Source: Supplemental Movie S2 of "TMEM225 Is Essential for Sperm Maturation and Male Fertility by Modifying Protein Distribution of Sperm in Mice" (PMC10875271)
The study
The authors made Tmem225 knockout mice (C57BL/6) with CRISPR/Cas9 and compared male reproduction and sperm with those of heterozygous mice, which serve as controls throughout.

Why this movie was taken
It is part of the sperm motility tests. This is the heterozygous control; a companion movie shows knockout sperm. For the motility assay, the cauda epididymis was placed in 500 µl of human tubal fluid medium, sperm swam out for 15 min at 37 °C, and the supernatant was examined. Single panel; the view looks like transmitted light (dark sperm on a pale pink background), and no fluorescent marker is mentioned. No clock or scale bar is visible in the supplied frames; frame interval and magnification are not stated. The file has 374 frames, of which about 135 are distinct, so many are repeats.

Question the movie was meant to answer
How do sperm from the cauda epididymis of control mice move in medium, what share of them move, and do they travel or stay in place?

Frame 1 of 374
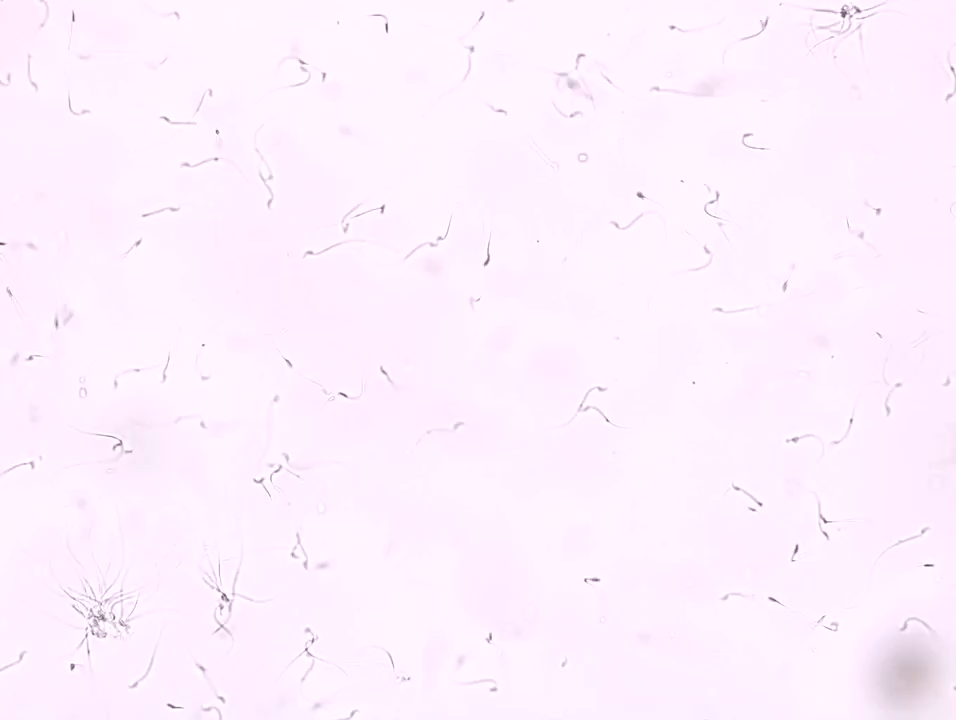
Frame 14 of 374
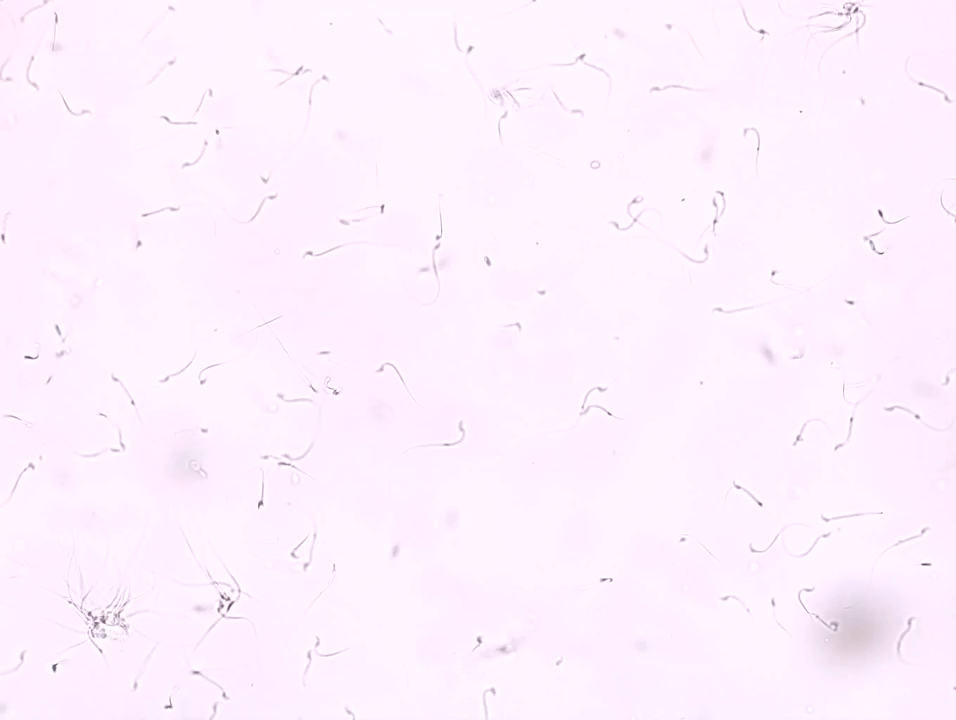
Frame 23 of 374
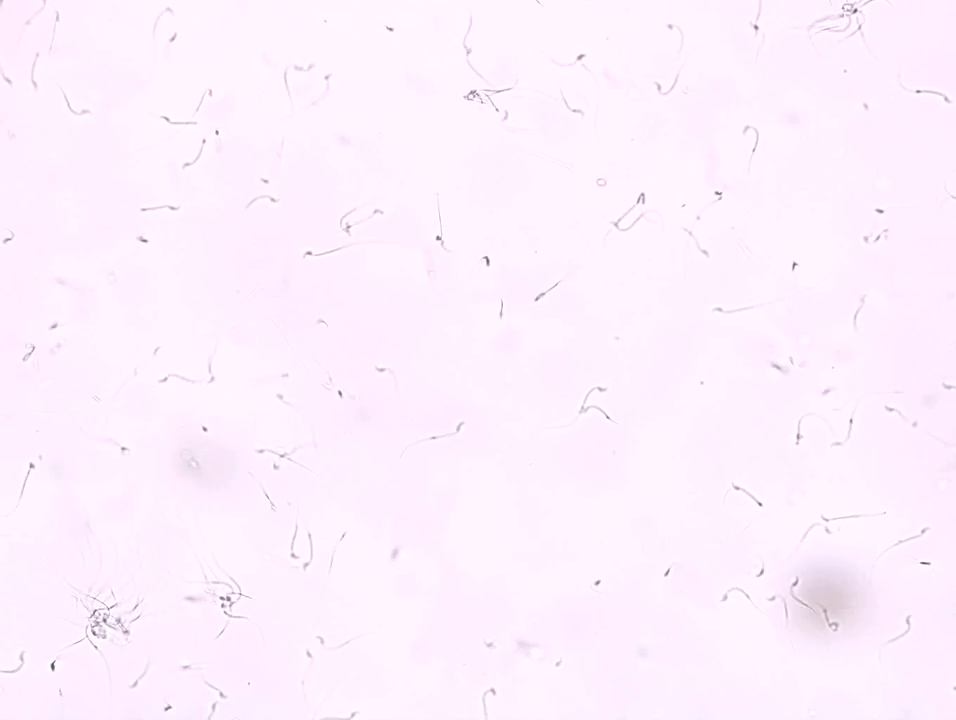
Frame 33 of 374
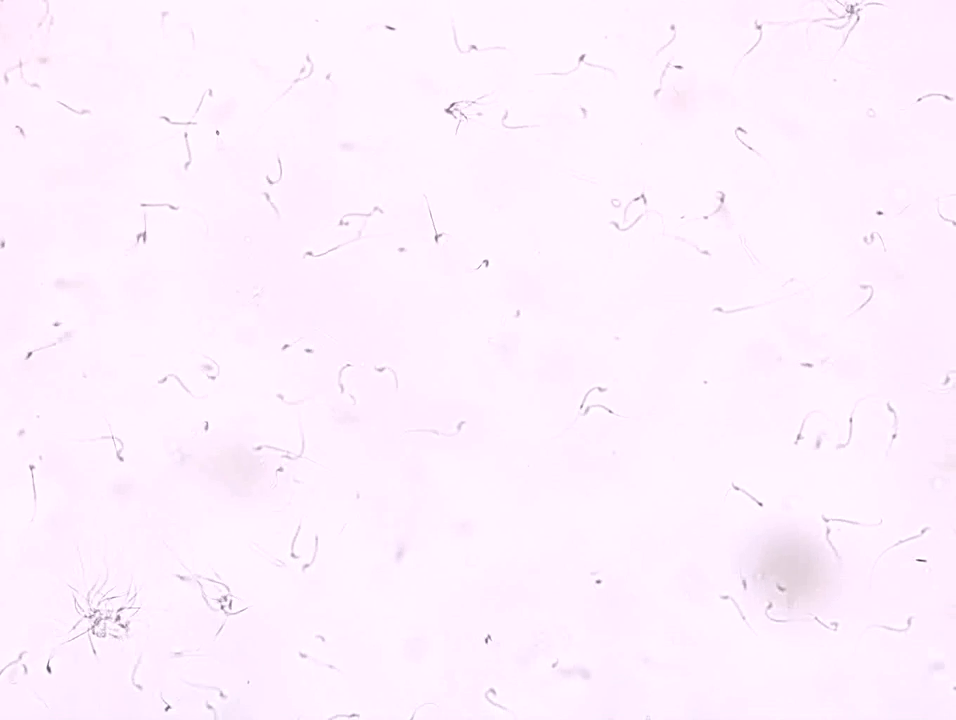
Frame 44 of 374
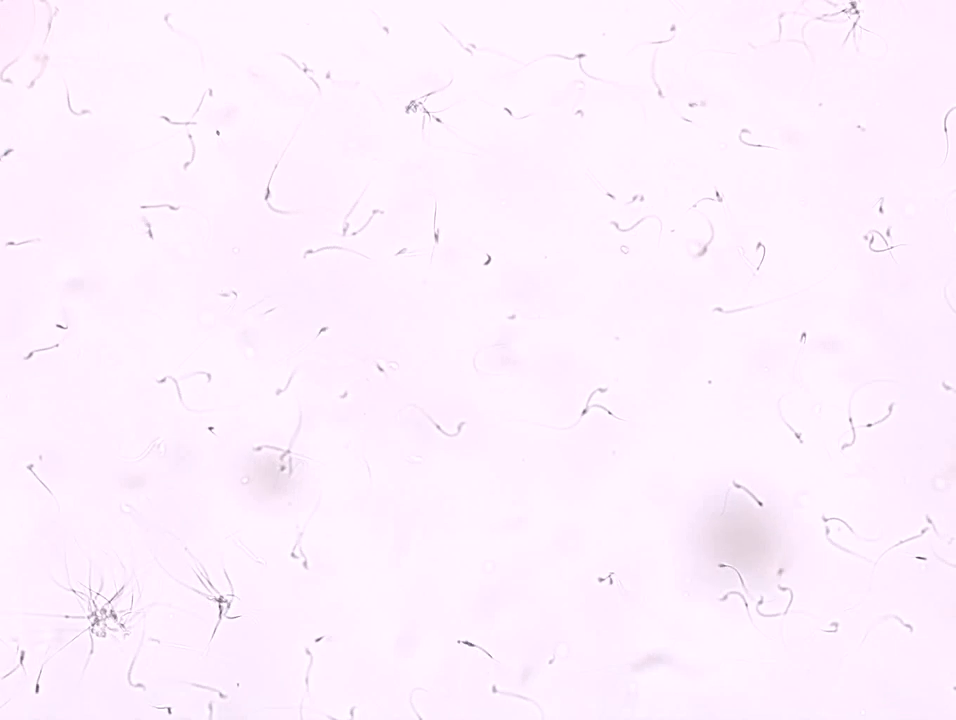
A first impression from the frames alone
A tethered sperm turns about a fixed point in one direction for about three full turns instead of wagging back and forth. The notes describe this cell as swinging. Across the sheets, its free part instead passes through an ordered sequence around an almost unchanged pivot. It points right (frames 1-14), up (23-33), left (54-83), down (96), down-right (104-134), right and up (149-173), up-left and left (182-192), down (214-273), right (299), up (324), left (342), down-left (352) and down-right (374). This is counterclockwise as displayed, with about 130-155 file frames per turn. Closely spaced frames (22-23, 83-86, 93-96) fit the same sense. A simple symmetric planar beat about a fixed head would give oscillation with no net turn. Persistent rotation implies a steady torque, probably from an asymmetric or chiral flagellar beat, and an attachment that works as a swivel. Turning rate could then report beat asymmetry in a cell that a tracker would score as non-progressive. The cell's identity over the whole movie is inferred from the fixed pivot.

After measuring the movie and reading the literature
Stuck mouse sperm spin steadily around their attachment
A control mouse sperm stuck at one point turned almost three times in one direction, and four stuck neighbours spun too, two each way, which matches the "tethered spinning" of mouse sperm described in 2014.

Mouse sperm that stick to a dish cannot swim away, but their tails keep beating. The first reader noticed that one such control cell did not merely wag; it went round. That is correct. Across 201 non-repeated images the tail of the cell at (797,436) advanced counterclockwise, as displayed, by 2.84 turns, with 38 of 40 five-step blocks advancing. The same bead-and-flap object is visible throughout. The total has one weak point: a smudge near frame 335 captures some versions of the tracker, which then report 1.84. The images themselves show the turning continue.

What cannot be shown comes next. The beat is undersampled and the file has no clock, so the torque source and any rate in Hz remain untested. That an asymmetric beat drives the turning is an inference.

The cell is not unusual. A systematic pass found four more clear control spinners among 52 persistent dark spots, making three counterclockwise and two clockwise with the focal cell. Seventeen spots wobbled without net turning, and sixteen were static. Spots are not cells, so this is no frequency. The linked partner turns opposite to the focal cell. Opposite turning beside unmoved static sperm argues against bulk flow or stage motion; weak stirring between the pair is not excluded (correlation -0.32). Both senses also argue against reading one cell's sense as a fixed chirality.

The clearer counterclockwise and clockwise heads look like mirror images. The side of the head bend matches the sense in six of seven control turners, but this was devised after looking, two heads are round blobs, and the exception is the focal cell. Tail lean likewise fails for the focal cell.

The source paper does not report rotation. Fig. 3 shows paths and CASA averages; the text cites the movies only for forward versus stationary sperm. The supplement text, Figs 6 and 7 and the graphical abstract add nothing on it.

The behaviour is already in print. Babcock and colleagues described tethered mouse sperm spinning about the attachment, alongside tethered cells that did not, and tied the sense to which cheek faces the viewer. Saggiorato and colleagues measured the rotation in tethered human sperm and linked its velocity to the second harmonic of the beat.

What is left is one hairpin-folded knockout sperm that turned about four times. It tips in and out of focus, so part may be tumbling. A single cell supports no statement about the genotype.

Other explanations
1) Wagging sampled sparsely: excluded for this cell by 201 images, ~1%; true of many other stuck spots (17 wobble). 2) Aliasing of much faster turning: needs almost a full extra turn between images with sharp tails; ~2%, not directly testable without a faster recording. 3) Cell replacement: same bead-and-flap object throughout, ~1%. 4) Bulk flow or stage motion: static sperm do not move and neighbours turn oppositely, ~3%. Local stirring by a neighbour: velocity correlation with the linked cell -0.32, one pair, smoothed, no significance test; it goes in the direction coupling would give, so a minor contribution is not excluded. 5) One-handed chiral beat as sole cause: disfavoured, 3 CCW and 2 CW control cells; viewing side could still combine with chirality. 6) Temporal second harmonic versus mean curvature as the source of asymmetry: cannot be separated. Mean tail lean gives no single rule: 5 of 6 control turners measured lean toward the turning direction, the focal cell leans away.

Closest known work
Nearest: PMC4354980 (Babcock et al. 2014, BMC Biol; opened). Mouse epididymal sperm loosely tethered to the chamber; many rotate round the attachment site ("spinning"); right-cheek orientation gives CCW and left-cheek CW, and one cell reversed sense when it flipped; other tethered cells do not spin. Same: species, one-way turning about a tether, both senses, spinners beside non-spinners. Differs: high-speed imaging and scored head orientation there; here a compressed movie in HTF, longer multi-turn records, Tmem225 genotypes. PMC5680276 (Saggiorato et al. 2017; opened): tethered human sperm revolve at 0-0.5 Hz, velocity set by the second harmonic; already covers turning rate as a read-out of beat asymmetry. PMC8159377 (opened at keyword passages): mouse sperm tethered at the head, head free to turn about the tether point; no multi-turn spinning in the passages seen. Left as new: at most one spinning hairpin-folded knockout sperm.

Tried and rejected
Nearest-peak and unfiltered trackers and tracks centred at y=437 lose the focal cell at a smudge near frame 335. Head bend and bulge as predictors of sense: post hoc, focal cell contradicts, kept as suggestive only. Tail lean: no single rule. Partial or uneven control turners not counted as spinners: (460,423) -0.76, (905,623) -1.09, (33,466) +0.89 all in its first half, (346,224) +0.46; unstable: (880,211), (281,459). Knockout partials not counted: e.g. (355,501) -0.92 with uneven steps, (431,376) +0.88, (102,422) +1.14 nearly all in its second half, (774,177); (413,335) fell from 1.24 to 0.24 with penalty. (99,48) is weak. Genotype comparison not made.

